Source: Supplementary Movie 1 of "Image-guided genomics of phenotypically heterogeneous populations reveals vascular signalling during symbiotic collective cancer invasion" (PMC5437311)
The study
The authors grow human non-small cell lung cancer cells as spheroids (compact balls of cells), embed them in a 3D matrix, film them live, and develop an image-guided way to pick out chosen living cells, grow them and analyse their gene expression.

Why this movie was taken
It is part of the basic description of the unsorted parental H1299 line, before any cells are selected. One spheroid is embedded in Matrigel (2.0 mg/ml); no drug or other treatment is mentioned. It is a single panel of greyscale transmitted light, with no fluorescent marker shown; the large dark round object is the spheroid. The methods give one image every 10 min for 20 h with a 10x objective for this kind of recording, which fits the 121 frames; no clock is printed, and the exact delay between embedding and the first frame is not stated. Scale bar 70 µm.

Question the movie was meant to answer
How do the spheroid and the cells at its edge behave over time in the 3D matrix, and do cells enter the matrix and, if so, in what arrangement?

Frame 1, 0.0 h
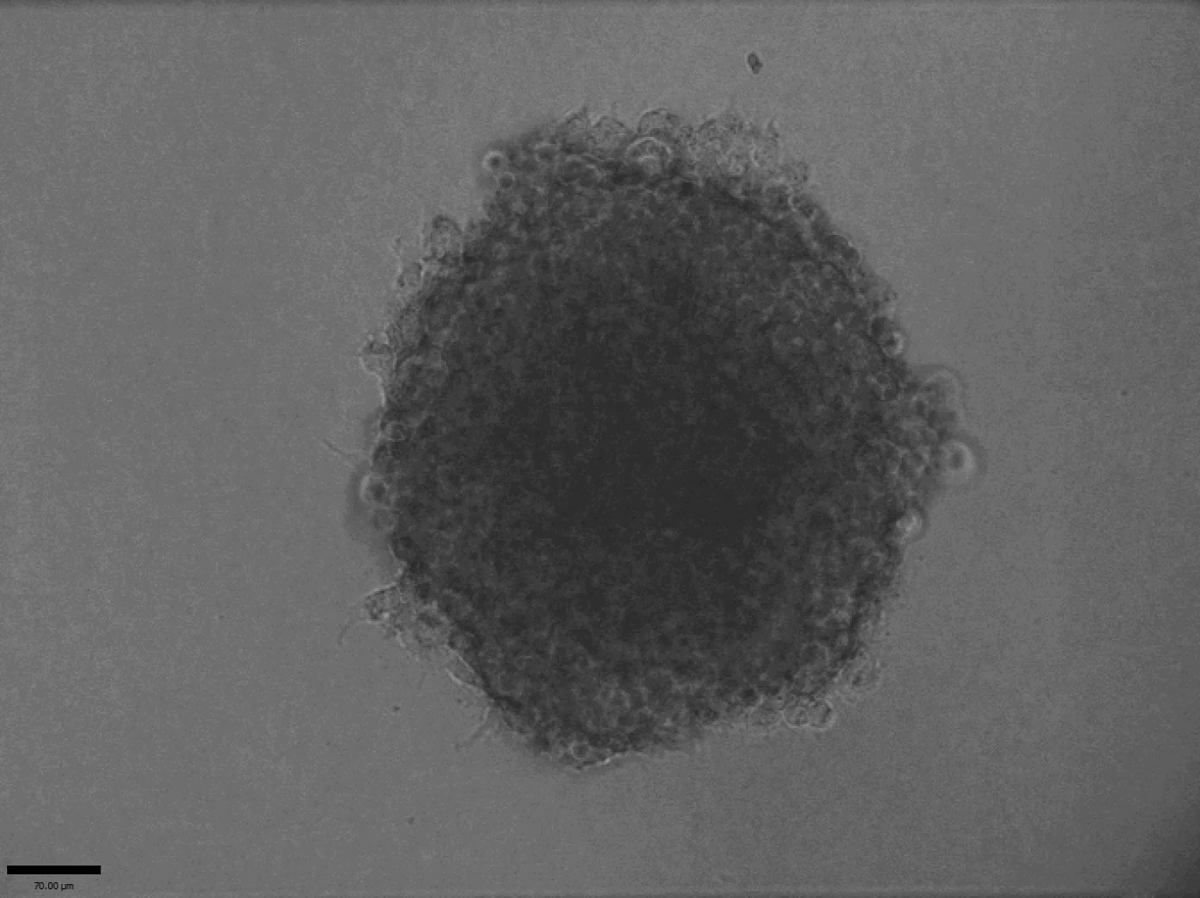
Probably a few thousand H1299 lung cancer cells are packed into a ball, held together by cell–cell adhesion and their own secreted matrix, and surrounded by Matrigel, a laminin- and collagen IV-rich basement membrane gel. H1299 cells are known from other work to be p53-null and rather mesenchymal. To leave, a rim cell would have to extend actin-driven protrusions, grip the gel through integrins, pull with actomyosin, and either squeeze through the mesh or open it with proteases. If it keeps its junctions, it can draw followers behind it in a chain; if it loses them, it goes alone. The movie tests which of these the unselected population does.

At the start, the cells are still essentially one compact mass, roughly 450 µm across, with no strands or streams in the surrounding gel. The core is dark because light crosses many cell layers, so it cannot be read as necrosis. The rim is already uneven: many cells are rounded and loosely bulging, whereas a few along one flank extend fine, hair-like processes tens of micrometres into the matrix. Those cells have probably begun probing and gripping the gel, since some time may have passed after embedding, but none has visibly moved its body out.

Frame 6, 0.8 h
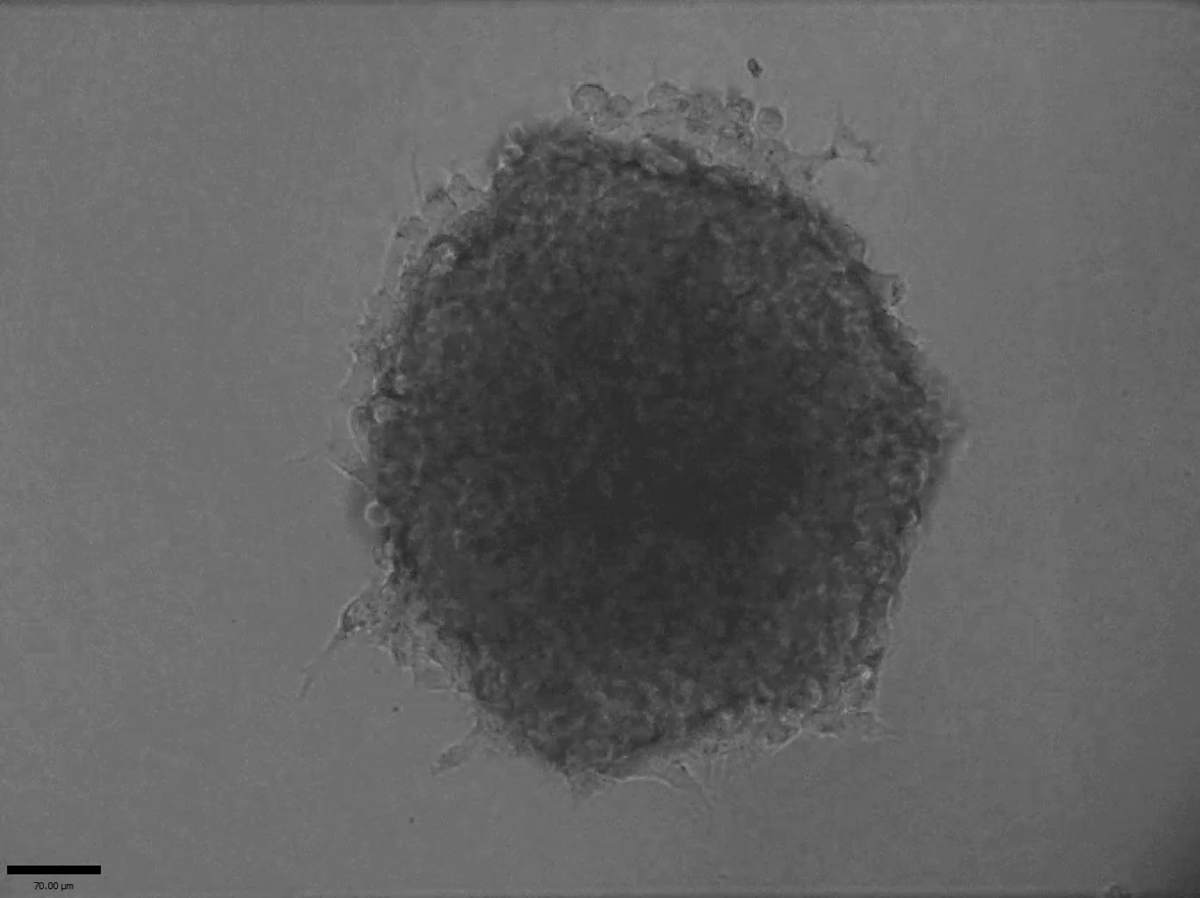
Cells at the rim have moved from probing to pulling on the matrix, and a few are starting to shift their bodies outward, all within 50 minutes. On the flank that already had hair-like processes, one cell drives a tapered protrusion roughly 50 µm further into the gel, mostly in the first half hour, and its body follows to the base. At the opposite shoulder another cell spreads into a branched, star-like shape, and near the lower pole a spindle-shaped cell points outward, still close to the mass. About 1 µm/min fits actin-driven extension, probably anchored by integrins on laminin; elongated bodies suggest mesenchymal rather than rounded movement.

The leaders arise at separate places, with no file of followers yet. Along the top, a loose group of rounded cells now stands apart from a sharper dense edge, and the bulge of rounded cells on the far side has flattened. The mass itself is not compacting, because its projected diameter rises slightly, from about 450 to 460 µm; a focus shift or slight rotation probably accounts for the sharper edge.

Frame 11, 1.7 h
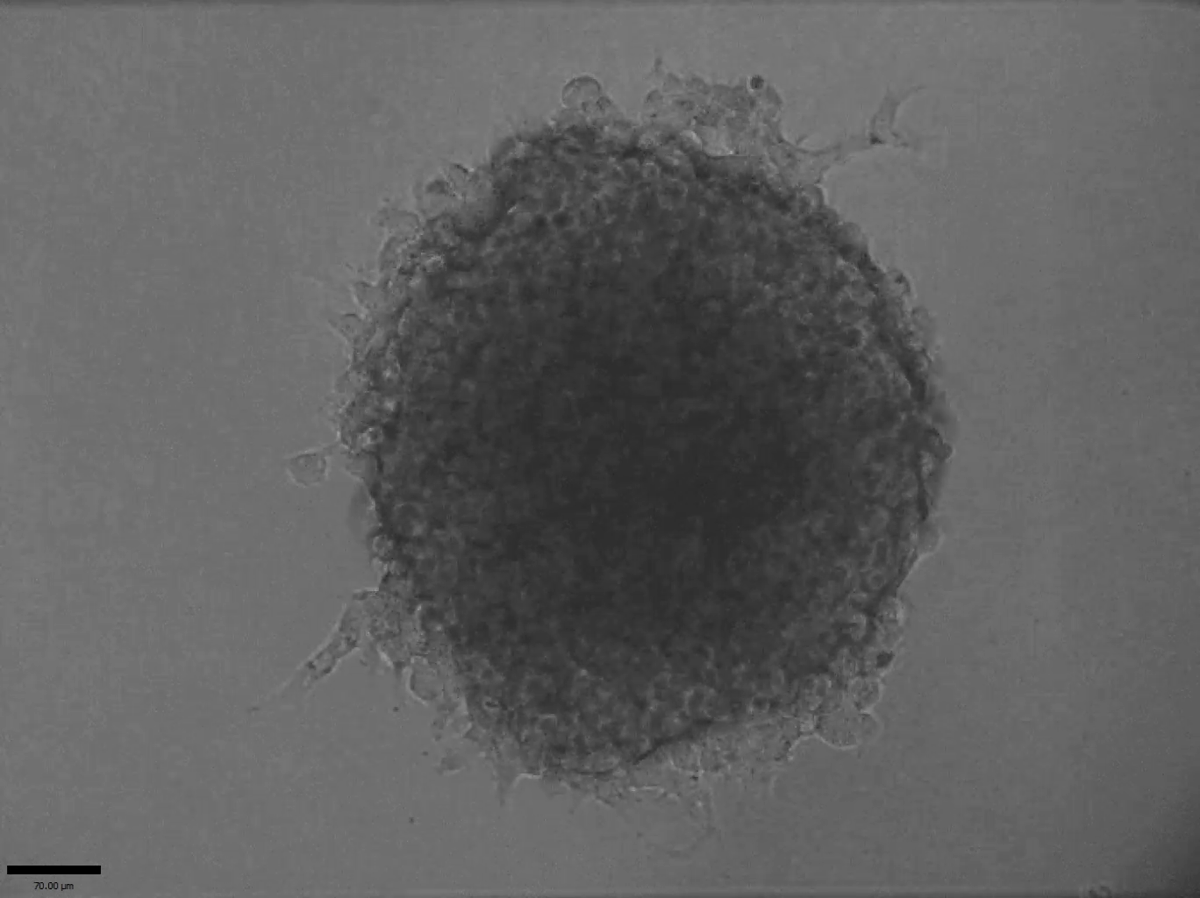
The first leaders are now carrying their bodies into the Matrigel while staying physically linked to the mass. On the flank with the longest protrusion, the leader's body becomes a stout strand and its tip gains roughly 35–40 µm, with a broad base of rim cells behind it that could become followers. The star-shaped cell moves about as far, its branched front probing in two directions and a thin stalk trailing to the rim. Higher on the first flank, where there had been only fine processes, a cell body appears by about 1.2 h and then holds position on a thin tether. This fits protrusion, grip and actomyosin pulling, though the tether could be a retraction fibre or a cell–cell link.

Progress is uneven: the spindle cell near the lower pole does not advance and fades, perhaps retracting or leaving focus, whereas close by a thin, hooked process curls roughly 50 µm out of the rim by 1.2 h without a cell body following it. The loose cells on top flatten into a more continuous cluster, probably spreading and adhering to one another. The mass keeps widening slowly, to about 470 µm, as rim cells spread.

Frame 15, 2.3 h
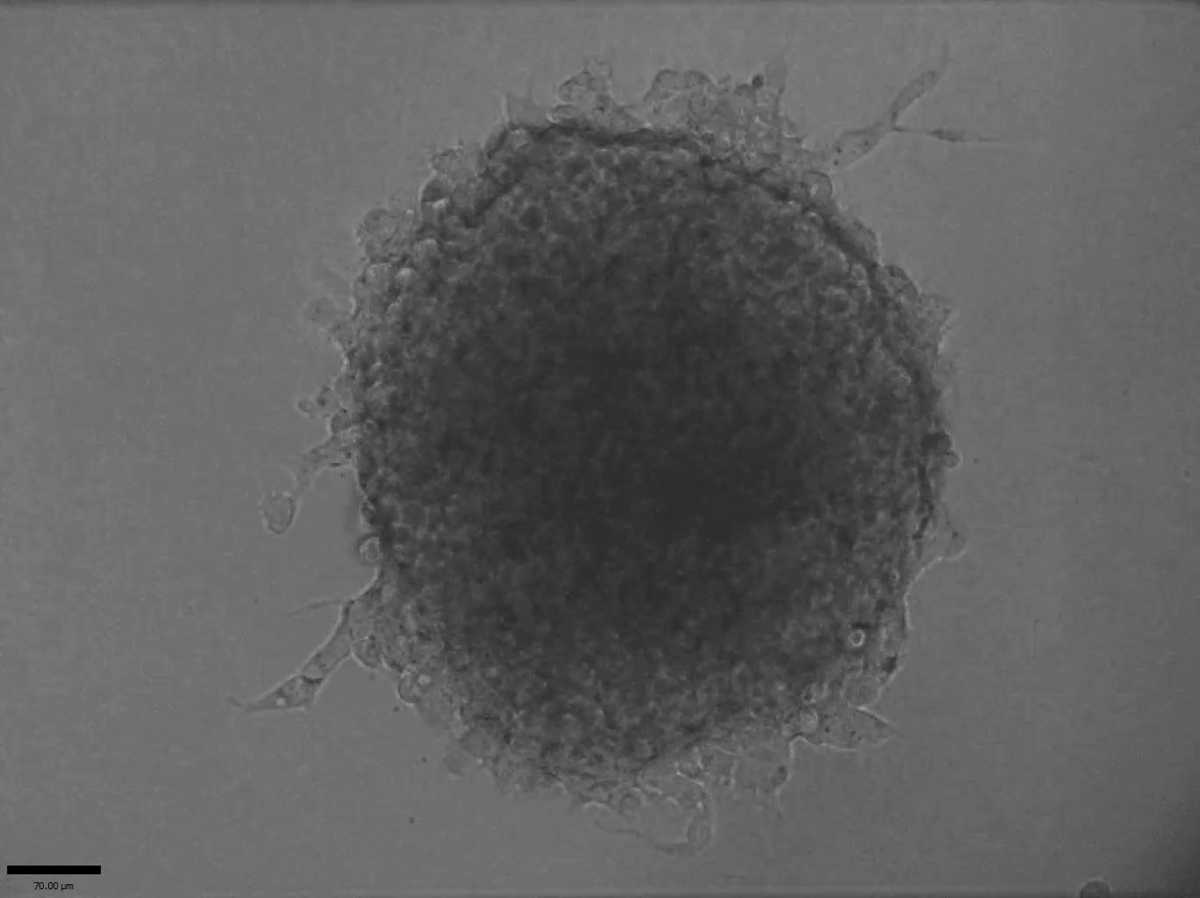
More rim cells are now polarising and crawling, and the leaders differ in how they do it. The star-shaped cell lengthens both arms, one by about 30 µm and the other by about 60 µm, while its stalk thickens into a stout body and its link to the mass becomes hard to trace. It is probably pulling its rear forward, and the open fork suggests that neither front has won.

On the lower flank, the leader's tip gains only some 15 µm, but cell material fills the strand to its broadened front. Its segments could be two cells in file, though one elongated cell is possible.

The tethered cell, static earlier, moves roughly 40 µm obliquely outward, mostly late in the interval. Its tether is now thick near the rim, which favours a cell–cell link over a retraction fibre, with a possible follower.

A rounded cell on the lower far side becomes pointed, and a curved process sharpens at the lower pole. The mass keeps its size; shifting surface texture may reflect rearrangement, slight rotation or focus.

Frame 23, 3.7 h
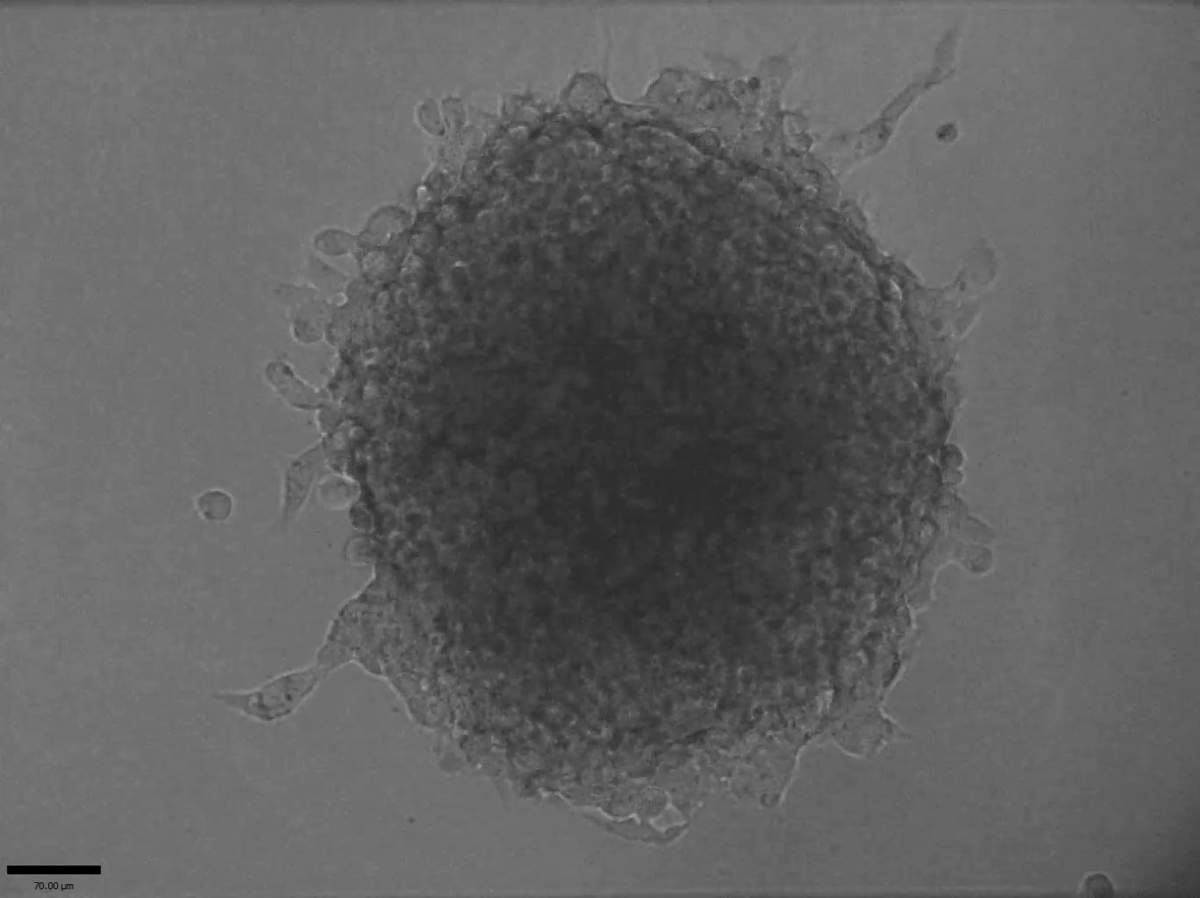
Some cells are now breaking contact with the spheroid and invading singly, while elsewhere a leader keeps followers, so both arrangements coexist in this population. The tethered cell loses its visible link by about 2.5 h, swings obliquely along the flank, then turns back outward as a rounded body. It covers a path of roughly 100 µm at about 1.2 µm/min but ends only about 50 µm from its start. Static debris nearby argues against gel drift; weak adhesion with contractile, amoeboid-like movement is plausible. My suggestion of a durable cell–cell link there was wrong, though another pointed cell now emerges near the same site.

The forked leader resolves its competing fronts: its side arm thins to a thread, separates by about 3.2 h and rounds into a dark body roughly 13 µm wide, about half the width of a free rounded cell, so either a shed fragment or a small second cell. The remaining arm straightens. On the lower flank, rim cells widen into a wedge behind the leader, whose tip advances only about 15 µm, supporting multicellular movement.

From about 2.8 h, rounded or club-shaped cells push out along the upper-left rim, with a few opposite, showing that exit is spreading beyond the first leaders.

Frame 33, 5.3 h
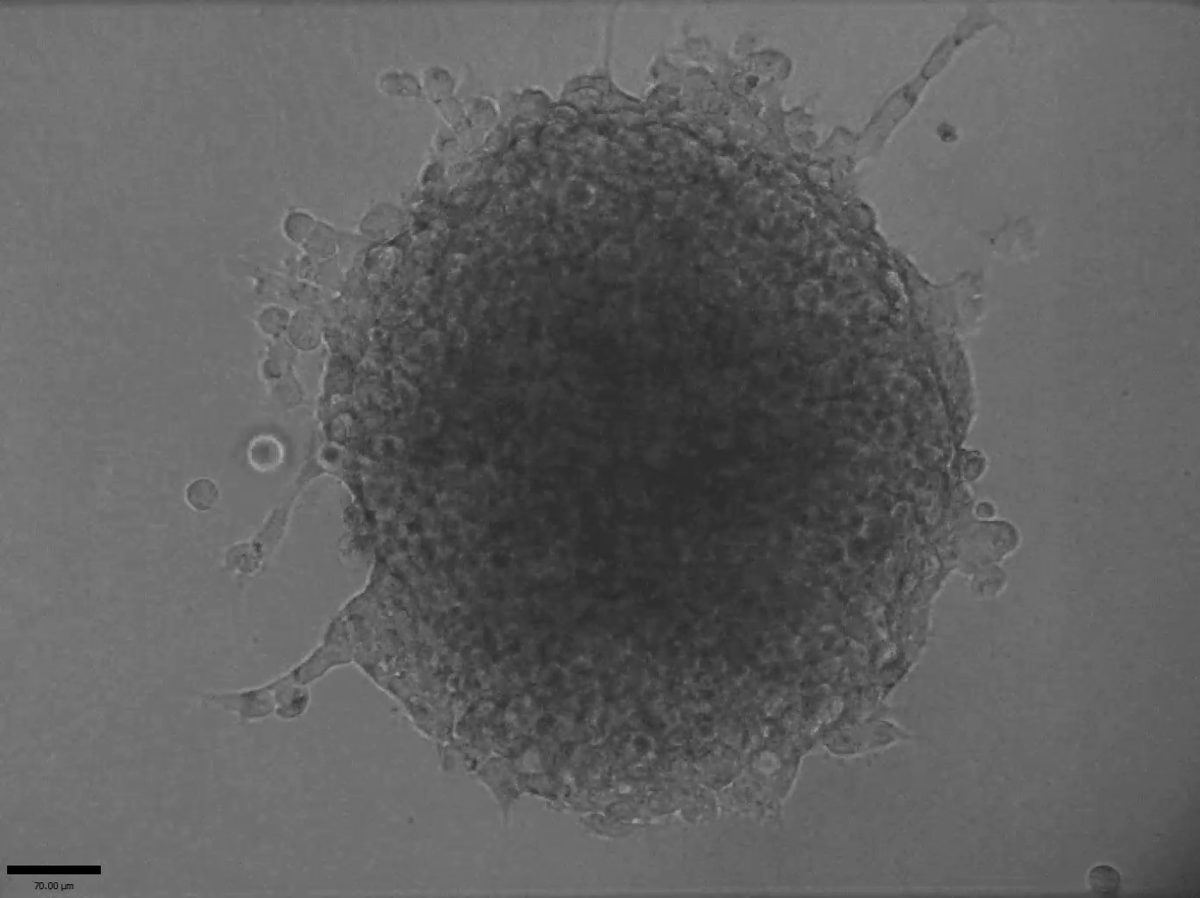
The cells now leave mostly as short multicellular files, with a few going alone. On the upper right, the long leader, hard to trace to the mass earlier, now heads a segmented strand, probably two or three cells, running back to a rim foot. Its tip gains about 35 µm and begins to bend. The small dark body beside it turns ragged without moving, favouring a dying fragment over a second invader. Along the upper left, rounded cells push out some 30 µm in bead-like rows, staying in contact. At the right shoulder, a club-shaped cell pulls free by about 4.2 h and crawls on as a single, ragged-edged cell.

The rounded cell freed earlier gains only about 12 µm, which weakens my suggestion of sustained amoeboid movement. A rim cell instead rounds up, waits until about 4.5 h, then moves out roughly 55 µm with no visible protrusion; weak adhesion or passive release could explain this. The front of the nearby pointed cell advances about 55 µm, and by 5.0 h a boundary crosses its body, so it is probably a leader with one follower, whose tail still reaches the rim.

The lower-flank leader retracts and rounds near 4.0–4.2 h, then re-extends with little net gain. Two bodies now sit in its strand, supporting two cells, though division is possible.

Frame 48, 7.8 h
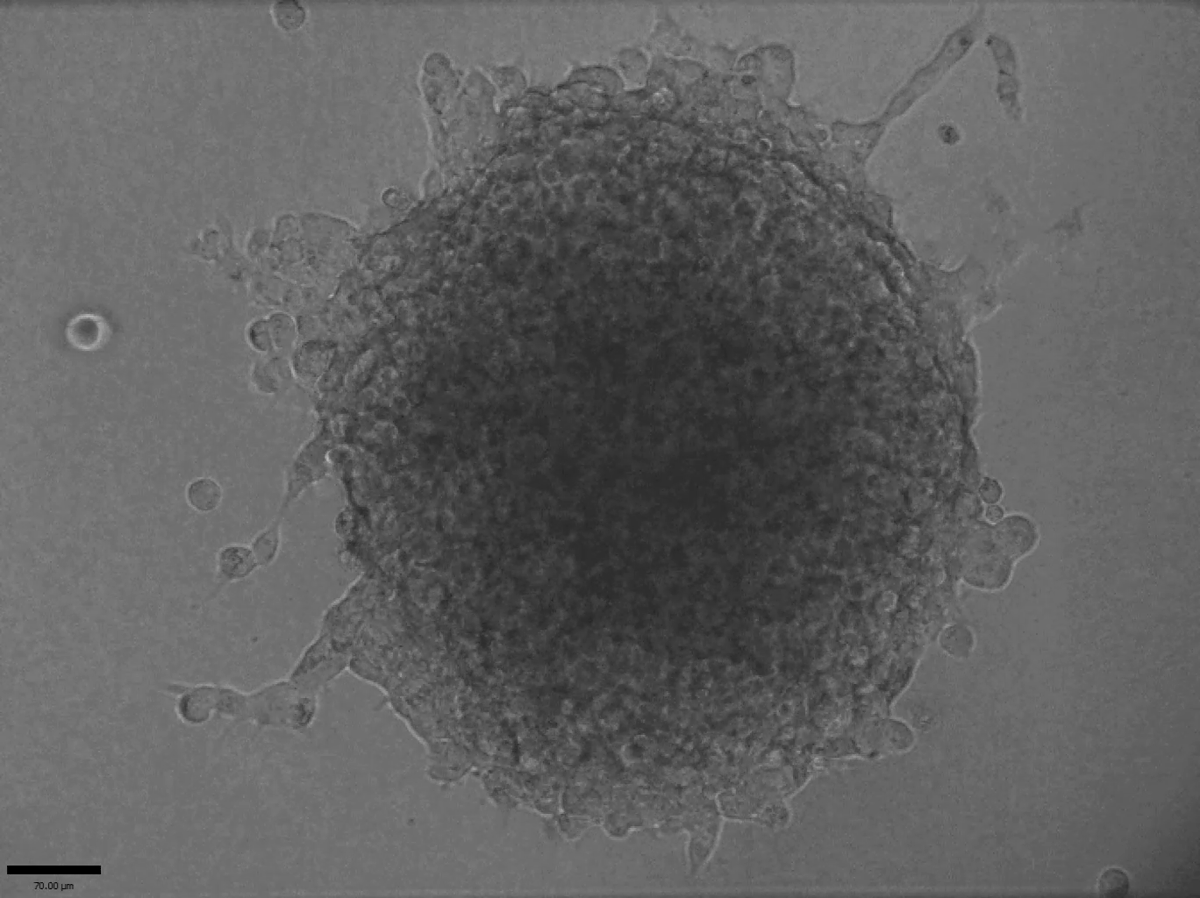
Links within the files now break and sometimes re-form as the cells advance, so one exit route can give both collective and single-cell invasion. In the upper-left row, the foremost rounded cell breaks off by 5.8 h and ends some 95 µm away, fast and then slowing. At the upper right, the leading end of the file bends back and, by 7.2–7.8 h, draws away as two bodies meeting at a septum. On the lower flank, the leader sends out a long protrusion by 6.7–7.0 h, shortens it and rounds, yet its body gains about 40 µm with another cell behind. The cell shed at the right shoulder briefly has a file of rim cells behind it near 6.8 h, then is alone again by 7.8 h.

The rounded cell released near 4.5 h travels roughly 160 µm, veering outward, at about 1.4 µm/min near 6 h and half that by the end, while a neighbouring free cell stays still. Sustained travel weakens my passive-release explanation and favours amoeboid migration, although local flow at another depth is possible.

The pointed leader and its follower lose their tail to the rim by 5.7 h; from 7.5 h a new rim cell reaches them, perhaps along their track. One upper-left cell rounds, gains a midline cleft near 7.3 h and becomes a pair, probably by division, so growth may also lengthen the clusters.

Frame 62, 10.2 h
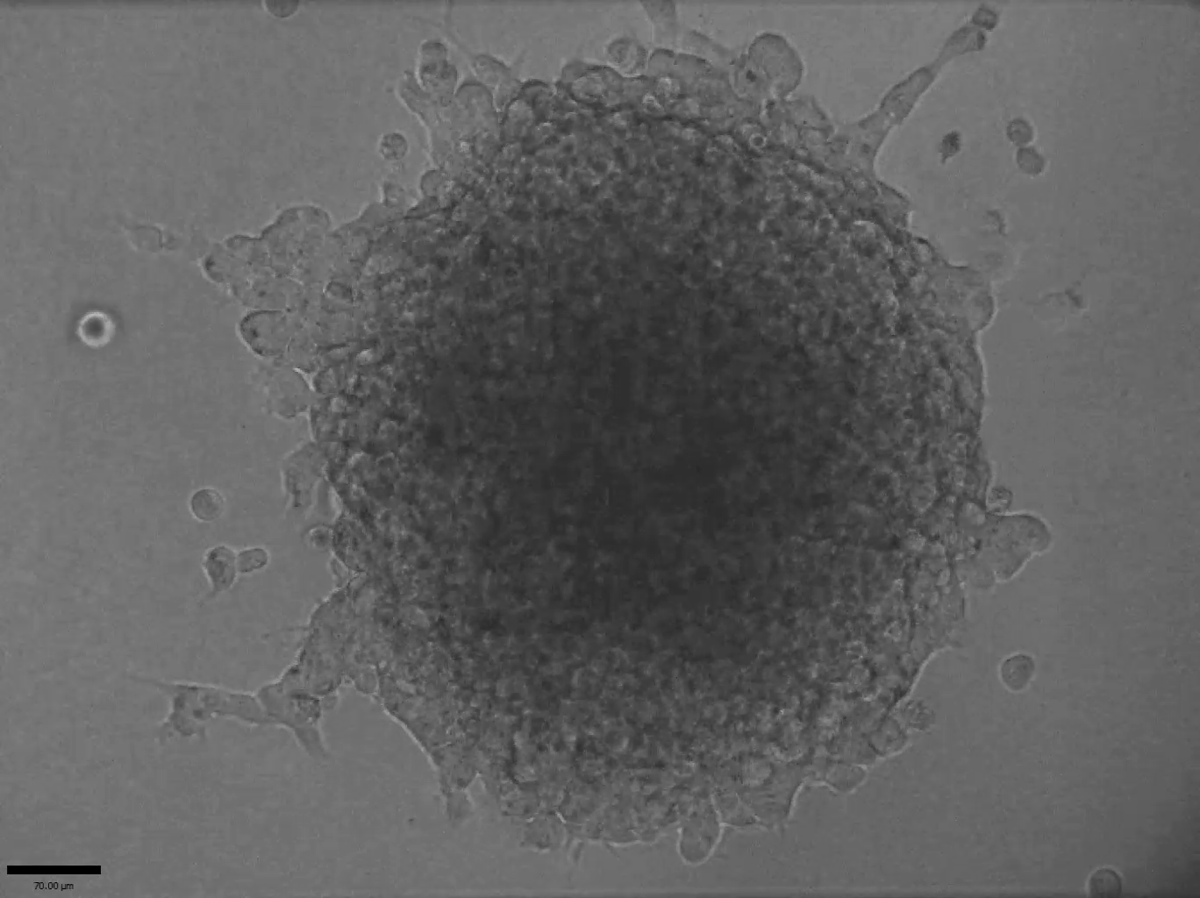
Links keep failing again, so groups as well as single cells are released from the spheroid. On the left flank, the renewed strand between the leader–follower pair and the rim breaks by 9.0 h and the rim cell shortens back, leaving the pair isolated a second time. At the upper right, the two front bodies stay tied to the file by a thin thread until about 8.8 h; it then disappears and they round up in contact.

Other cells leave alone: one on the lower far side travels about 45 µm after 8.2 h, at roughly 0.4 µm/min, trailing a thread for part of the way. The rounded cell that had travelled so far stops by about 8.2 h and drifts some 15 µm back, so its amoeboid drive, if it had one, was not lasting. At the tip of the upper-left cluster, a rounded cell stays in contact until about 9.8 h, then elongates and extends about 45 µm outward, switching from rounded to elongated movement.

The lower-flank leader stays rounded for about an hour and is crossed by a cleft from about 9.3 h, so it probably divides, and its file barely advances. The strand meanwhile sprouts fine protrusions and a side spike as its base thickens. The upper-left rows merge into a broad lobe, probably through renewed cell–cell adhesion.

